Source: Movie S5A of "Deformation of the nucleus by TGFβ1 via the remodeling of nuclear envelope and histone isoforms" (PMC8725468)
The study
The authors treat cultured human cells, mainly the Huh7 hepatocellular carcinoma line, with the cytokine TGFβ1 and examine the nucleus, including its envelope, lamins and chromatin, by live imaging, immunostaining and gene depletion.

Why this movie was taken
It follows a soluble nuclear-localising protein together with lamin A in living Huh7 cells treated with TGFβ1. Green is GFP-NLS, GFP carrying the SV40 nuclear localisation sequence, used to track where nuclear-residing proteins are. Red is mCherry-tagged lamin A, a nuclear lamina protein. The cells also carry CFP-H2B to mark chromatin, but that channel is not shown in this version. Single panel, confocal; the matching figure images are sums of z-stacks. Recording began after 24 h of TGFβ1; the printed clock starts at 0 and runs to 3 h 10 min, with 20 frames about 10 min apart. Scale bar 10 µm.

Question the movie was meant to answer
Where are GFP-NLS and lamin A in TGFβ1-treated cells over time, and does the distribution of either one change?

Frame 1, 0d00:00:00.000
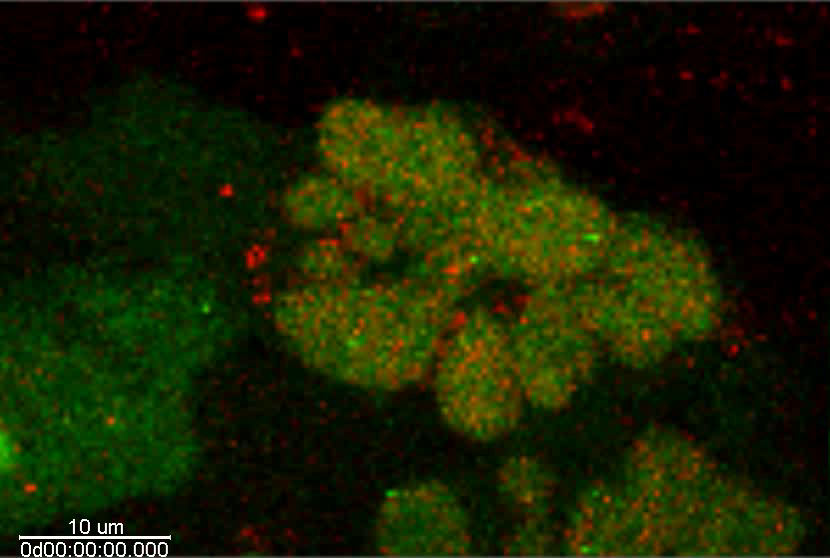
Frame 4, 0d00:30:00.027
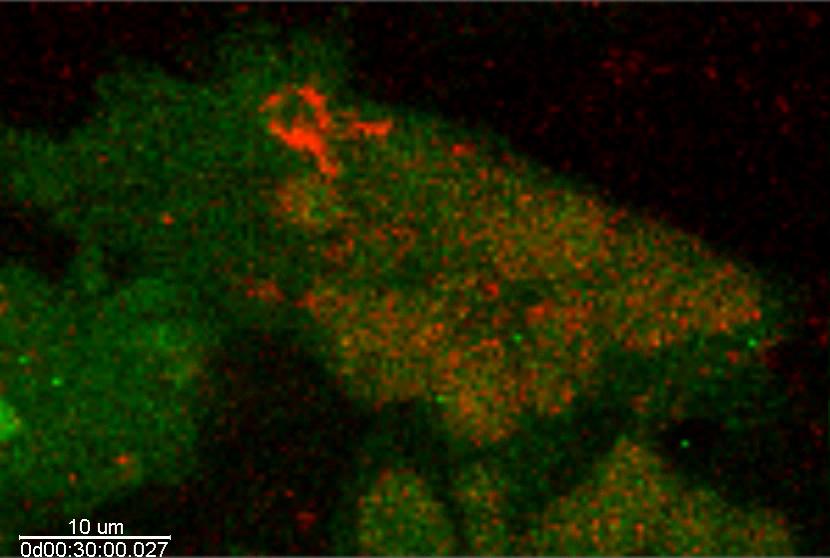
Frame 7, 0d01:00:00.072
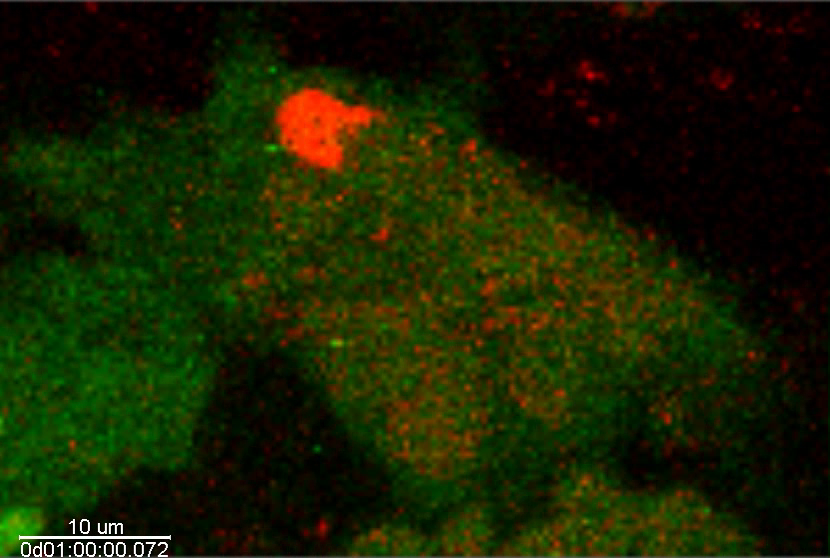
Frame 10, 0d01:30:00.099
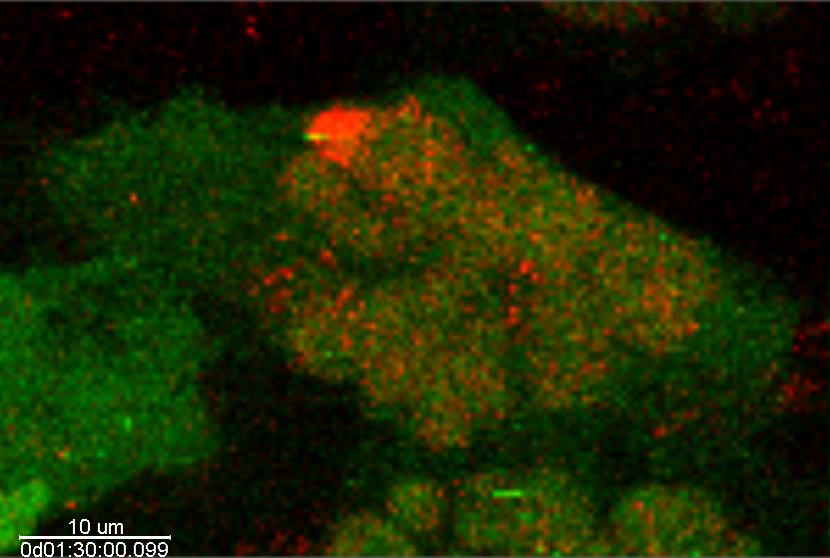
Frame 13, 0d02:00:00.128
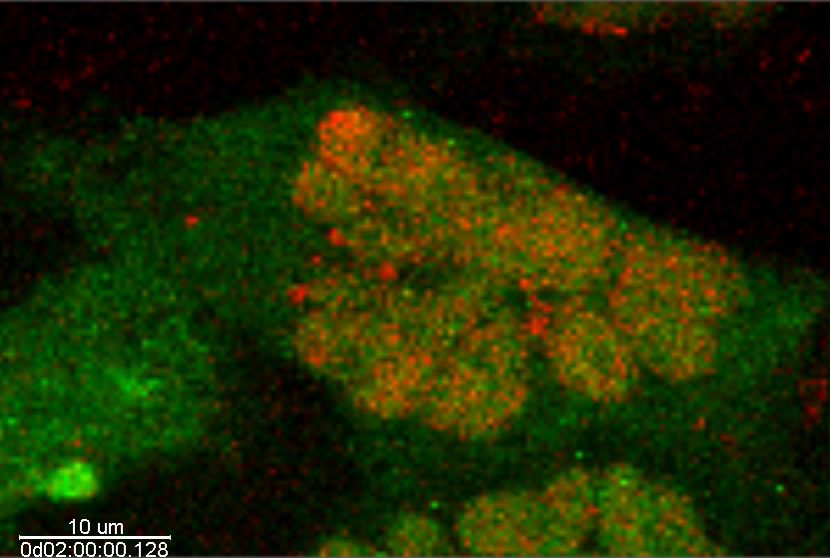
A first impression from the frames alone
The barrier begins to recover only after the lamin A ring has filled in, and the patch shrinks as GFP-NLS returns. Lamin A is an open ring at 30 min, an open bowl at 40 and nearly solid by 60, while GFP-NLS stays almost equal in lobes and cytoplasm. The lower lobes begin to stand out at about 70 min, and contrast rises clearly at 80-90 min just as the patch shrinks. This order suggests that lamin A closes inward over an exposed surface and that sealing triggers its release. One event cannot separate cause from coincidence, and a hollow shell can look like a ring in a summed stack.

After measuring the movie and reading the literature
Lamin A patch fills around nuclear repair time
In four nuclear ruptures in TGFβ1-treated liver cancer cells, a lamin A patch formed and became compact before or at about the time the nucleus regained its lost protein, clearly earlier in only two of the four, so filling is not shown to be what seals the nucleus.

The tests that would settle this claim could not be run: there is no membrane, BAF or ESCRT marker, no 3D stack, and only one cell carries both GFP-NLS and lamin A. Cause and mechanism are therefore untested.

The observation in that one cell is real. Between 20 and 30 min the GFP-NLS nucleus/cytoplasm ratio collapses from 3.2 to 1.3 and a lamin A ring appears on the upper lobe. The dark fraction of its interior falls from 0.58 to 0.27 to 0.03 at 30, 40 and 50 min. Fitted recovery onset is 57.5, 65 or 75 min depending on the cytoplasm region, and only one of the three intervals clearly excludes 50 min. The patch shrinks from 70-80 min. Nucleoplasmic lamin A falls while the patch fills and rises as it shrinks, as expected for exchange with a mobile pool.

Across four ruptures in three cells, compaction clearly precedes recovery in two, both in one S3 cell. It does so by best fit in S5A, and is simultaneous with recovery in S4A, where lamin A returns to the lobe while the ring's hole is still closing. In none is recovery clearly first. In S3 and S4A lamin A is its own leak reporter. A resolved ring that contracts is seen once, in S4A.

Several results go against the reader's interpretation. In the second S3 rupture leakage worsens for 30-40 min after the patch is compact, and the patch begins to dim just before the ratio turns, so filling is not sealing and release need not await recovery. The paper's Fig. 3G shows GFP-NLS edging up while the cluster still grows. Repair is not delayed in BAF A12T cells that fail to recruit lamin A/C. For it: the single LMNA-knockout nucleus never recovers over 8 h. Saturation and summed stacks mean that filling in S5A may partly be a cap turning or collapsing.

I conclude that lamin A gathers at the rupture and becomes compact before or around the time of repair, then disperses as import resumes; what seals the nucleus is unknown. The source paper already plots cluster loss with GFP-NLS return, and recruitment of mobile A-type lamins to ruptures is known. Its absolute GFP-NLS curve may include field-wide brightening, since a neighbour nucleus brightens too. What is left as new is the timing, and one measured ring contraction: modest and testable.

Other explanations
1. Lamin A sheet is itself the seal and its closure restores the barrier (about 10%). For: S4A closure and lobe recovery coincide; 1 knockout cell does not recover. Against: S3 event 2; BAF A12T cells that fail to recruit lamin A/C repair without delay.
2. Projection: a hollow cap or collar in a summed stack looks solid as it turns, collapses or saturates (about 20% as full explanation of filling in S5A). For: ring, V, solid within 20 min, with saturation. Against: S4A stays a ring for over 80 min and contracts stepwise, but that is one other cell.
3. Coincidence: repair and patch turnover each take tens of minutes (about 15%). For: lags vary from none (S4A) to over an hour (S3 event 1); strict order clear in only 2 of 4. Against: no event shows recovery clearly before compaction.
4. Imaging artefact (under 3%): zero shift between S5A and S5B; N/C cancels global drift; three cytoplasm regions show the same loss and rise, though the right-hand one is noisy.
In S3 and S4A the reporter is lamin A, so its return and patch loss are not independent.

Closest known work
Nearest: PMC8725468 (source; passages and Fig. 3 opened): same event, cluster loss with GFP-NLS return, knockout failure. Left as new: time of patch filling against N/C recovery in 4 events, and measured ring contraction in 1.
PMC9617480 (opened, passages): laser ruptures in MEFs; nucleoplasmic lamin C accumulates within about 50 s, lamin A seen at 60-70 min; lamin C knockdown speeds NLS leakage. Differs: laser damage; no closure-to-recovery timing in the passages read.
PMC8909658 (opened, passages): mobile A-type lamins recruited through BAF, gradually becoming immobile; 10 min imaging. Differs: no late dispersal in the passages read.
PMC9458464 (opened, passages): BAF A12T cells lack lamin A/C recruitment; GFP-NLS recovery not delayed, re-rupture within 90 min commoner; mentions the lamin 'scar'. Speaks against lamin A as the seal.
PMC11645434 (not opened; abstract only): lamin A slower and weaker than lamin C at ruptures.

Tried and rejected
My earlier statement that all four events show the same order was too strong: 2 clear, 1 best fit, 1 simultaneous. Absolute nuclear GFP: rejected, the ratio to a neighbour nucleus is flat. Right-hand cytoplasm: too noisy to time onset. S5A convex hull after 70 min: takes in nuclear speckle. S4A ring before frame 28: broken into pieces, unusable. S3 N/C at frames 26-27: background box contaminated (bg 25-29); fixed-threshold patch area unusable where the intact nucleus exceeds it, so saturated pixels were used. One script stopped on an empty mask after drawing its panels; redone. S1 and S2 not opened (no lamin or NLS). The refutation test, recovery without lamin A, was available only as one knockout cell.

